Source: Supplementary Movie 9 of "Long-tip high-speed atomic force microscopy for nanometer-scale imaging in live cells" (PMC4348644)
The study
The authors grow a very long (~3 µm), thin carbon tip on a soft cantilever, so that high-speed atomic force microscopy (AFM) can scan live mammalian cells in tapping mode. They film the surfaces of COS-7 cells, HeLa cells and cultured rat hippocampal neurons.

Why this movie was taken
It is one of three neuron movies at different culture ages. The neuron, from a newborn rat, is at 13 days in vitro (DIV), grown at low density on a layer of glia, with no drug or ligand stated. It expresses mEGFP, used only to find the cell and position the tip; no fluorescence is shown here. The single panel is a topographical image of a dendrite and its surroundings: the orange colour reports surface height (brighter is normally higher), not a molecular marker. White arrows are the authors' annotations. Scan area 5 × 5 µm, 5 s per frame, about 8.5 min, played at ×100; printed clock in seconds; scale bar 1 µm.

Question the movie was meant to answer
What changes in shape, if any, occur on and around a live dendrite over seconds to minutes?

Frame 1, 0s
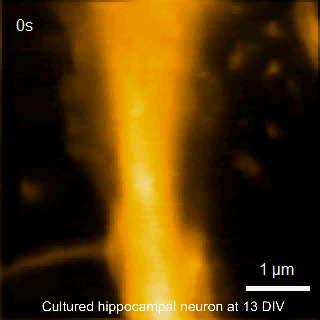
At 13 days in culture, this hippocampal neuron holds up a thick dendrite, about 1 µm across in its narrower stretch, flanked by much lower, thinner material. The height map shows only the outer surface. From other work, a dendritic shaft is supported by microtubules and carries mitochondria and vesicles, while actin beneath the membrane drives filopodia, thin sheets and early spines. At this age, dendrites are typically still forming synapses, and their protrusions can extend, retract or change shape within seconds to minutes.

The dendrite's highest points form an elongated crest along the shaft, perhaps where organelles or cytoskeletal bundles push the membrane up, though height alone cannot identify them. Low, irregular skirts beside the shaft are probably thin lamellar membrane, but could belong to underlying glia. A slender process about 0.2 µm wide meets one flank and runs out of the scan area; it could be a dendritic filopodium or a crossing axon. On the opposite flank, a stubby shoulder may be an immature spine or a ruffle, with tip shape broadening its edges. Scattered low mounds nearby are unidentified.

One frame cannot show motion, so this is the baseline: the experiment asks which of these structures remodel without added stimulation.

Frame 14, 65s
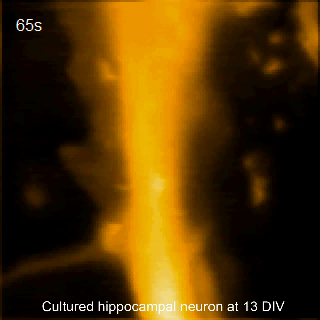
The dendrite keeps its shaft but rebuilds its margins, and the rapid remodelling supports reading the low skirt as active lamellar membrane. On the flank with the slender process, the skirt pushes out a pointed flap, rounds it into a lobe by 20-30 s, draws much of it back, then ends with a new point. In other neurons, such cycles come from branched actin pushing the membrane while retrograde flow and myosin pull it in; that is probably the engine here. Farther up this skirt, a small ridge rises from about 35 s.

From about 55 s, a knob some 0.3-0.4 µm wide rises where the slender process meets the shaft, while the opposite shoulder has sunk and narrowed. That loss favours a ruffle over a stable spine. The knob may be another ruffle or a nascent spine. The process itself persists.

The shaft's own surface is not quite inert: a faint dimple on its upper part is visible in the first frames and gone by about 55 s, perhaps a closing endocytic pit, though height alone cannot tell.

Away from the shaft, a low mound gains a second peak and elongates, perhaps a moving glial or neurite edge. The shaft's slight sideways shift is partly drift, since isolated mounds shift too.

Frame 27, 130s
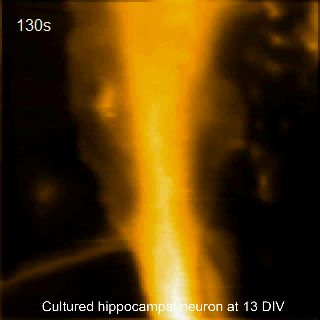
The dendrite's margin has switched from pointed protrusions to broad sheets, and one membrane fold rises and travels on the skirt. The pointed flap lasts until about 85 s and is absorbed into a smoother skirt edge by 100 s. The skirt across the shaft rounds into a lobe, so protrusion probably shifts along the margin as branched actin assembles in new places.

Farther up the shaft, the small ridge on the skirt swells to roughly 0.5 µm by 110 s, separates from the shaft and shrinks by 130 s. It also shifts about 0.5 µm along the dendrite in 65 s, far slower than typical motor-driven transport. This fits a dorsal actin ruffle carried by cortical flow, although successive folds could look similar.

The knob at the slender process spreads into a low web by 75 s and then shrinks, which favours a ruffle over a nascent spine. The process outlasts it, so it is probably supported independently.

On the upper shaft, toward the flank opposite the process, a shallow pit little more than 0.1 µm across opens at about 105 s and is still there at 130 s. Its size and sudden appearance would suit an endocytic pit, but nothing here reports a coat or uptake.

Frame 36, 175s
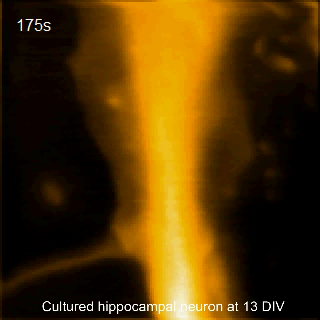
The dendrite keeps remodelling its margins around a shaft of roughly constant width, now with protrusion and withdrawal side by side on one skirt. On the flank with the slender process, the scalloped skirt draws in by about 0.2 µm along its middle, leaving a smooth concave edge by 170 s, while a point farther up sharpens from about 160 s. Probably actin still supports the point while contraction or slower assembly lets the neighbouring edge retreat; membrane tension could smooth the curve between.

The travelling fold shrinks to a spot about 0.2 µm wide but, allowing for drift, stays almost in place. Steady cortical flow therefore no longer carries it; the ruffle is shrinking where it stands, at least for now.

The web where the slender process joins rises again from about 160-165 s, so this junction repeatedly makes ruffles. Across the shaft, the lower shoulder flares at 135-150 s, ending in a point, then collapses to a bump against the shaft, while the skirt above it spreads down the dendrite.

The shallow pit on the upper shaft fades by about 150 s, some 40-45 s after it opened. Closure after uptake and simple flattening would look alike in height.

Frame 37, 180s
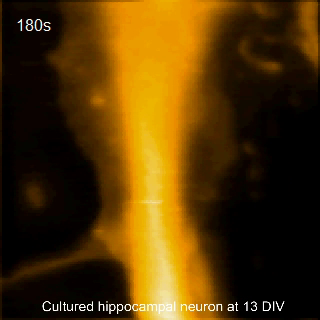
The dendrite barely remodels in these 5 s. The shaft, skirts, slender process and isolated mounds all move together by about 0.27 µm, so this is a shift of the scan area and not the dendrite crawling or bending. Once that is allowed for, the skirt beside the slender process keeps its concave edge and sharp point, the subsiding fold stays in place, and the web at the junction remains raised. These margins therefore hold their shape for at least one frame, probably because actin assembly and retraction are briefly near balance there.

The clearest local change lies away from the shaft: two separate low ridges now join into one curved ridge. A membrane edge there has probably lifted or a fold has lengthened, but whether it belongs to glia or a neurite is unknown, and one frame cannot show whether the join will last. The thin raised line across the shaft spans only a few scan lines, so it is more likely a brief tip disturbance than a membrane structure.

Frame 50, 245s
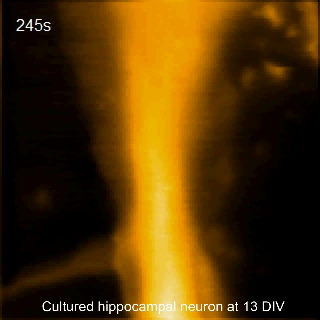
The dendrite shifts its protrusion to the junction with the slender process, where a thin sheet now spreads along a stretch of shaft that had none. The web there stays pointed until 210 s. By 225 s a lobe about 0.5 µm wide, with a raised rim, bulges beyond the process, rounds by 235 s, and is partly drawn in by 245 s. Fast spreading followed by recoil fits a burst of branched actin assembly, then retraction; a lifted edge could make the rim.

As the lobe recoils, a low veil flares on the other side of the junction, along the base of the process itself, from about 235 s. Membrane activity is therefore spreading from the shaft onto the process.

On the neighbouring skirt, the shrunken fold revives: it lengthens into an oblique ridge at 190-200 s, then flattens by about 235 s. The skirt's sharp point also withdraws, leaving a straighter margin. Slight softening of the image may exaggerate this smoothing, but the distant mounds remain crisp.

Those mounds show that the curved ridge was transient, splitting again after about 210 s. The shaft keeps its width, though a faint dimple returns on its upper part from about 215 s, near where one was seen in the first minute.

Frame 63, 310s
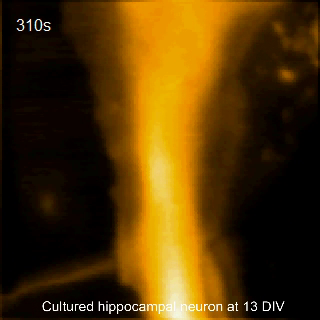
The dendrite sends a veil of membrane out along the slender process. The flare at the base of the process at 240-245 s moves away from the shaft as a low swelling, about 0.45 µm between 245 and 255 s, then thins and is lost by about 270 s, leaving the process as slender as before. That is roughly 2-3 µm/min. Actin waves, growth-cone-like flares that travel along young neurites, move at 2-3 µm/min [PMC5741660], so a small actin wave is plausible; a packet of membrane or cargo sliding outward would look similar. The process carries the veil but keeps its course, again suggesting its own supporting core.

Both flanks of the shaft also ruffle. Across from the process, the shoulder swells at 255-265 s, throws up a pointed, curled rim around a lower pocket by 290 s, then falls back by 300-310 s, repeating its earlier flare and collapse. Such recurrence suggests a hotspot where branched actin lifts a sheet that tension or myosin pulls down. At the junction, the web pushes out until about 290 s, and by 310 s a nearly continuous band joins it to the skirt above, where a small edge ruffle rises and flattens.

The upper shaft's dimple fades by about 290 s. Some distant mounds also sink or break up.

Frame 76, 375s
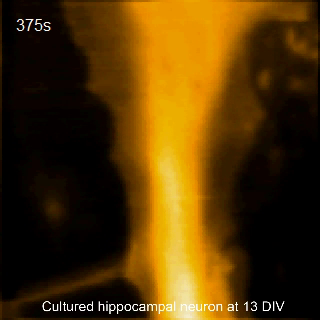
The dendrite launches a second swelling along the slender process and opens two pits on its upper shaft. By 320-330 s another ruffle peaks where the process joins. A swelling then leaves it, moving about 0.7 µm outward between 330 and 355 s before flattening. At nearly 2 µm/min this repeats the earlier veil and strengthens the comparison with actin waves, though nothing here shows actin. The junction web stays broad, pushes out again at 365 s, then loses much of that by 375 s; its withdrawal can be as quick as its advance.

The pits, each about 0.15 µm across, emerge from about 335-340 s. The one nearer the flank opposite the process lies close to the site of the earlier short-lived pit and may have begun faintly at about 300 s. A bump about 0.15-0.2 µm wide rises some 0.3 µm from it at 365-370 s and vanishes without covering it, perhaps a brief ruffle or something pushing up from below.

The skirt above the junction becomes stepped and then deeply concave. Across the shaft, the upper skirt builds an angular lobe by 340-355 s that persists, and near the base the shoulder raises a small curled knob from about 355 s, probably a new ruffle. The high patch on the crest blends into an elongated ridge, giving no support for a discrete organelle.

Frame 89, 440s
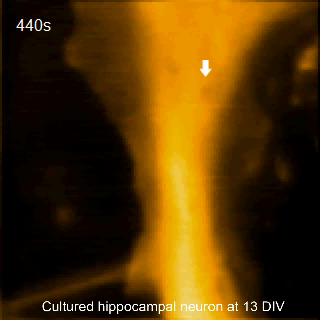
The dendrite deepens its two small pits on the broad upper shaft, where the authors' arrows point. The pit nearer the slender process's flank turns abruptly darker at 385 s and is at its clearest at 420-425 s, while its neighbour keeps much the same depth. Both persist to 440 s, moving with the drifting surface, so they are real, nearly stationary depressions. In COS-7 cells, clathrin-coated pits mapped by AFM open to 150-400 nm and last 40-330 s, averaging about 80 s [PMC5953504]. These pits, about 0.15 µm across and at least 100 s old, fall at the small end of that size range and within its lifetimes. Endocytosis is plausible, but height alone shows neither clathrin nor uptake, and neither pit has closed yet.

Around the shaft, ruffling continues. The upper skirt on the slender process's side pushes out a blunt point by roughly 0.3 µm, and its concave edge straightens. The process junction protrudes again: a swelling on the process moves back toward the shaft at 380-390 s, opposite to the earlier ones, and a bead briefly rises at the junction at 395 s, then membrane spreads below the process by 440 s. Across the shaft, the curled knob sinks into a smooth slope, supporting a ruffle; the upper lobe sharpens at 410-420 s, then rounds off.

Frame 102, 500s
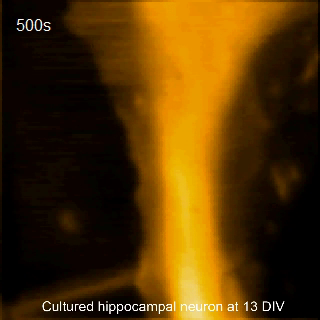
The dendrite loses one of its two surface pits. The pit at the arrow is distinct until 455 s, fades from 460 s and is gone at 470 s; a low rise occupies its place at 470-480 s and then flattens. It had been visible for about 130 s, or up to 170 s if its faint beginning counts. In COS-7 cells, just over half of clathrin-coated pits close as a neighbouring actin-driven swelling covers them [PMC5953504], so this sequence makes endocytic closure more plausible, though a pit that filled in without uptake would look similar. The other pit persists at nearly the same place on the shaft. A third, shallower pit appears lower down, on the narrower shaft beside the crest, from about 450 s and is clear by 465-500 s.

At the process junction, the web rounds into a lobe with a raised upper corner at 460-470 s, then shrinks by 500 s: another ruffle cycle that leaves the process intact. The skirt above loses its blunt point, straightens, and grows a new one farther up by 500 s. A small bump appears on this skirt around 460 s and lasts, probably a membrane fold or something beneath it. Across the shaft, the lower shoulder briefly curls again near 460 s, supporting a recurrent hotspot.

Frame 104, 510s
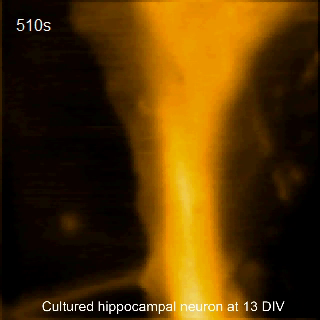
The dendrite spends these 10 s mostly withdrawing membrane near its junction with the slender process. The skirt just above the junction draws in by roughly 0.1 µm, allowing for a small drift shared with the isolated mounds, and deepens the notch there. The web tapers toward the process, continuing the withdrawal that followed the last ruffle; cortical contraction or actin disassembly probably drives it. The process again stays attached and keeps its course.

The remaining pit still sits on the upper shaft at 510 s, so it has been visible for about 175 s, while its lost neighbour has not returned. That is long for a clathrin-coated pit but still within the 40-330 s range reported in COS-7 cells [PMC5953504], so it could be slow, stalled, or a dimple unrelated to endocytosis. The shallower pit on the narrower shaft is also still open, after about a minute.

Across the shaft, the narrow ridge on the thin sheet's outer edge, already faint at 495-500 s, lengthens to about 0.5 µm, probably a lifting fold, and a low mound beside the lower shoulder becomes more distinct. The shaft ends the movie at nearly constant width: over 8.5 min without added stimulation, most remodelling stays in its peripheral membrane.

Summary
The dendrite combines a stable shaft with a restless border of thin membrane. From other work, microtubules probably support the shaft, while branched actin pushes out sheets and ruffles that contraction, disassembly and membrane tension draw back. Over 510 s the shaft keeps nearly constant width (about 0.8 µm at its narrow stretch) and course; its sideways movement is almost entirely scan drift shared with isolated mounds. Pointed flaps on the skirt give way to broader lobes by 100-130 s, and the margin later alternates between concave, straight and pointed. The junction with the slender process ruffles repeatedly, at about 55-75, 165-235, 275-295, 320-370, 390-400 and 440-470 s. Twice, at 245-255 and 330-355 s, a swelling leaves this junction and travels outward along the process. The opposite shoulder flares and collapses near 135-150 s, again at 255-310 s, and curls near 355 and 460 s. The shaft's surface opens and loses small pits throughout: a faint dimple in the first 50 s, one pit at 105-145 s, another dimple at about 215-285 s, then two clearer pits from 335-340 s. One of these disappears at 470 s; the other remains at 510 s, as does a third, shallower one that opened near 450 s.

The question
The movie answers this clearly for shape and partly for mechanism. Without added stimulation, the dendrite reshapes its low margins within seconds to tens of seconds: lobes, points and ruffles extend by a few tenths of a micrometre and withdraw, as 175, 245, 310, 340 and 375 s show. Its shaft barely changes over minutes (0 versus 510 s), apart from pits little more than 0.1 µm across that form and close on its surface. Nearby mounds also change, but their owner is unknown. Height alone cannot show actin, endocytosis or whether each skirt is dendritic or glial. No protrusion is seen becoming a stable spine. One dendrite cannot show how typical this is.

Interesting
First, the process junction repeatedly makes ruffles and twice sends a swelling outward at roughly 2-3 µm/min, close to the 2-3 µm/min of actin waves in younger hippocampal neurites [PMC5741660]. I am confident of the recurrence and the movement, not the cause. Imaging labelled actin and Arp2/3 during AFM, with Arp2/3 inhibition, would test it; varying tip force or scan rate would check whether scanning provokes ruffling.

Second, the two clearest pits have different fates: one closes after about 130 s or more, followed by a low rise at its place, and the other is still open after about 175 s. Clathrin-coated pits in COS-7 cells last 40-330 s, averaging about 80 s, and often close under an actin-driven swelling [PMC5953504]. Endocytosis is therefore plausible, and the pits near similar sites at different times could be hotspots, but faint onsets make the lifetimes minimum values. Correlated imaging of clathrin, dynamin and a pH-sensitive cargo would test it.

Third, the slender process keeps its course while flares come and go at its base and pass along it, suggesting a supporting core of bundled actin or microtubules. I am confident it persists, but not whether it is a filopodium or a crossing axon. Labelling actin, tubulin and axonal or dendritic markers would distinguish these.

